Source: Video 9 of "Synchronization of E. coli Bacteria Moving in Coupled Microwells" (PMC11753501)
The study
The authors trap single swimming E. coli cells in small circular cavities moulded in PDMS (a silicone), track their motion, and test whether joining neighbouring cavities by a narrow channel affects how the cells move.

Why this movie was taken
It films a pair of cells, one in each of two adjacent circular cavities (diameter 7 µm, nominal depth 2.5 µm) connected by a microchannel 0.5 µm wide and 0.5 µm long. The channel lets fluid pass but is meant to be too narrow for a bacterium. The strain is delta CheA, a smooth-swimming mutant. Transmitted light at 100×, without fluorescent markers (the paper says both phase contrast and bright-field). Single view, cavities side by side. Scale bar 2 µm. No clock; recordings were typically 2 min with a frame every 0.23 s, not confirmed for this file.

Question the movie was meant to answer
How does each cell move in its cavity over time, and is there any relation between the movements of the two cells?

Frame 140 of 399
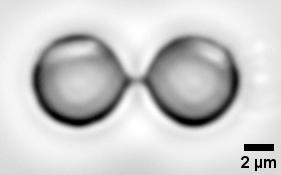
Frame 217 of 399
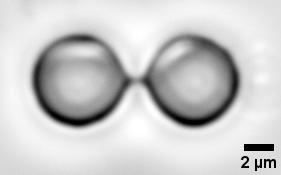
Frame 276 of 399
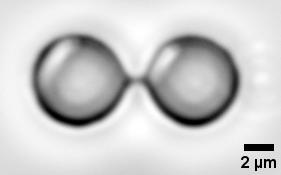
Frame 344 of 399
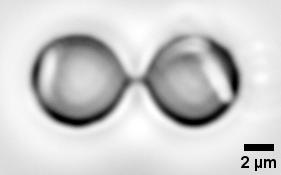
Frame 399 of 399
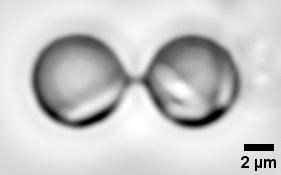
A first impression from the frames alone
Extra swimmers reach the cavities, so the microchannel may not be the only fluid path between residents. Faint out-of-focus bodies pass outside the cavities throughout. Sharper rods appear inside the cavity outlines around frames 129-133, 176-180 and 262-269, and a long rod stays from about frame 313. If that rod is inside, as its wall-following suggests, the chamber has an opening or a gap for cells. This matters for mechanism: two sealed, rigid cavities joined by one channel cannot exchange net volume of incompressible fluid, leaving only shear or recirculation across the mouth. A leak would allow net flow through the channel and could also couple the cavities through the shared gap.

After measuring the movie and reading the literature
Extra bacteria swim into wells open by design
Extra bacteria really do swim into these tiny paired wells, but the wells are pits open to the surrounding suspension and the authors say second cells sometimes jump in, so it is not a leak; whether fluid above the wells helps to link the two cells was not measured.

Height and flow cannot be measured from this single view, so the mechanism part of the finding is untested.

Two smooth-swimming E. coli circle in two joined wells, and other swimmers appear inside the outlines. That is true. One third cell enters the right well at frame 314 and stays for the remaining 86 frames. The bright area of that well doubles (1496 against 679 px) and a second rod is detected in 93% of frames, against 12-14% in earlier windows. It follows the wall at about 26 frames per lap while the resident takes about 10. Shorter visits occur at 262-268 and 391-395 on the left; those at 129-133 and 176-180 on the right are faint and may be at another height.

In Video 8 two of two extra rods examined are sharp inside a well and leave over the wall opposite the channel. In Video 7, without a channel, two of two bodies examined cross rim and well in a straight blurred path, so I count them as fly-overs and withdraw my earlier reading of them as entries. Two automatic rim detectors missed these visible crossings and are not used.

This is the design, not a leak. The wells are open pits under a bacterial suspension, and the supplement says that a second cell at times 'jumped in', that one of the two was often quickly forced out, and that such images are discarded. The sealed, rigid pair that the first reader reasoned from does not exist. It remains true that the channel is not the only fluid connection. The authors considered this and dismissed it with unconnected wells. Video 7 indeed shows no locking (mean rho -0.01), but its wells are further apart and its cells differ by 0.69 rad/s, above any reported coupling, so it could hardly lock anyway (assuming 0.23 s per frame). Reported coupling falls more steeply with channel length than 1/r^2 in spacing, which speaks for the channel. I give an important overhead share about 10%.

The published phase trace of this pair matches mine and ends near 74-75 s; the third cell enters at 72 s and the movie runs to about 92 s. In the mostly unplotted part the pair stays in step (R = 0.98, offset 42 degrees), one pair over nine laps. The shift to that offset began before the cell arrived. An apparent passage between wells at 392-396 is not established: the left loses a rod, but the right gains no measurable area, and similar dark spots occur without passage.

Overall: a correct observation with an ordinary explanation already in print.

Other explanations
1. All extra rods lie above or below sealed wells: about 2%. For: single view; Video 7 bodies and the faint ones at 129-133 and 176-180 may be fly-overs. Against: the wall-following third cell, and the open preparation.
2. Accidental gap: about 1%. Against: no bonded lid in the Methods.
3. Entry only through the channel: under 1%. Against: Video 8 rods leave opposite the channel (2 of 2).
4. Duplicates, artefact or division of a resident: under 1%.
5. Fluid above the wells carries an important part of the coupling: about 10%, inference, no direct test possible here. For: open top; fitted k hardly changes with channel width (0.17, 0.18, 0.19 at 1 µm) although the model predicts proportionality; Video 7 is a weak control (centres 11.4 µm against 7.6 in Video 9; rates differ by 0.69 rad/s assuming 0.23 s/frame, above the largest reported k, 0.38). Against: Video 7 shows no locking (mean rho -0.01); the authors say adjacent unconnected wells generally did not couple; k falls 2- to 3-fold from 0.5 to 2 µm channel length, steeper than 1/r^2 with spacing (0.69). Caution: Video 8 spacing measures 9.8 µm where 8.5 is nominal, so scale bars may be off by about 15%.

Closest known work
PMC11753501 (source, opened): reports open wells, second cells jumping in and being discarded, and considers bulk coupling. Left as new: only that in Video 9 a third cell stayed at least 86 frames with the resident, neither being forced out, while the pair stayed in step (1 case).
PMC6203773 (opened, passages): vortices of dense B. subtilis coupled through open fluid between pillars, and cites coupled chambers; not single cells.
PMC8112864 (opened, passages): collective motion in circular microwells about 90 µm wide; no pairs.
PMC6481738 (abstract only): open against capped microwells for protein diffusion; no swimmers.
PMC12820085, PMC7214458 (abstracts only): bacteria in micron-size passages; not needed to explain the entries here.

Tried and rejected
Well-to-well passage at 392-396: downgraded; right-well bright area does not rise and septum dark spots also occur without passage. Video 7 bodies as entries: withdrawn, they look like fly-overs. Rim-crossing detectors: insensitive, not used. Third cell as cause of the phase shift from -10 to +50 deg: rejected, the shift starts near frame 290-300, before entry. Core detector misses rods at the wall and flags residents and a floating object in Video 8 (344-384). Video 1 occupancy uses one brightness threshold, not checked well by well. Checks failed (missing module). Videos 2-6 and 10 not opened.

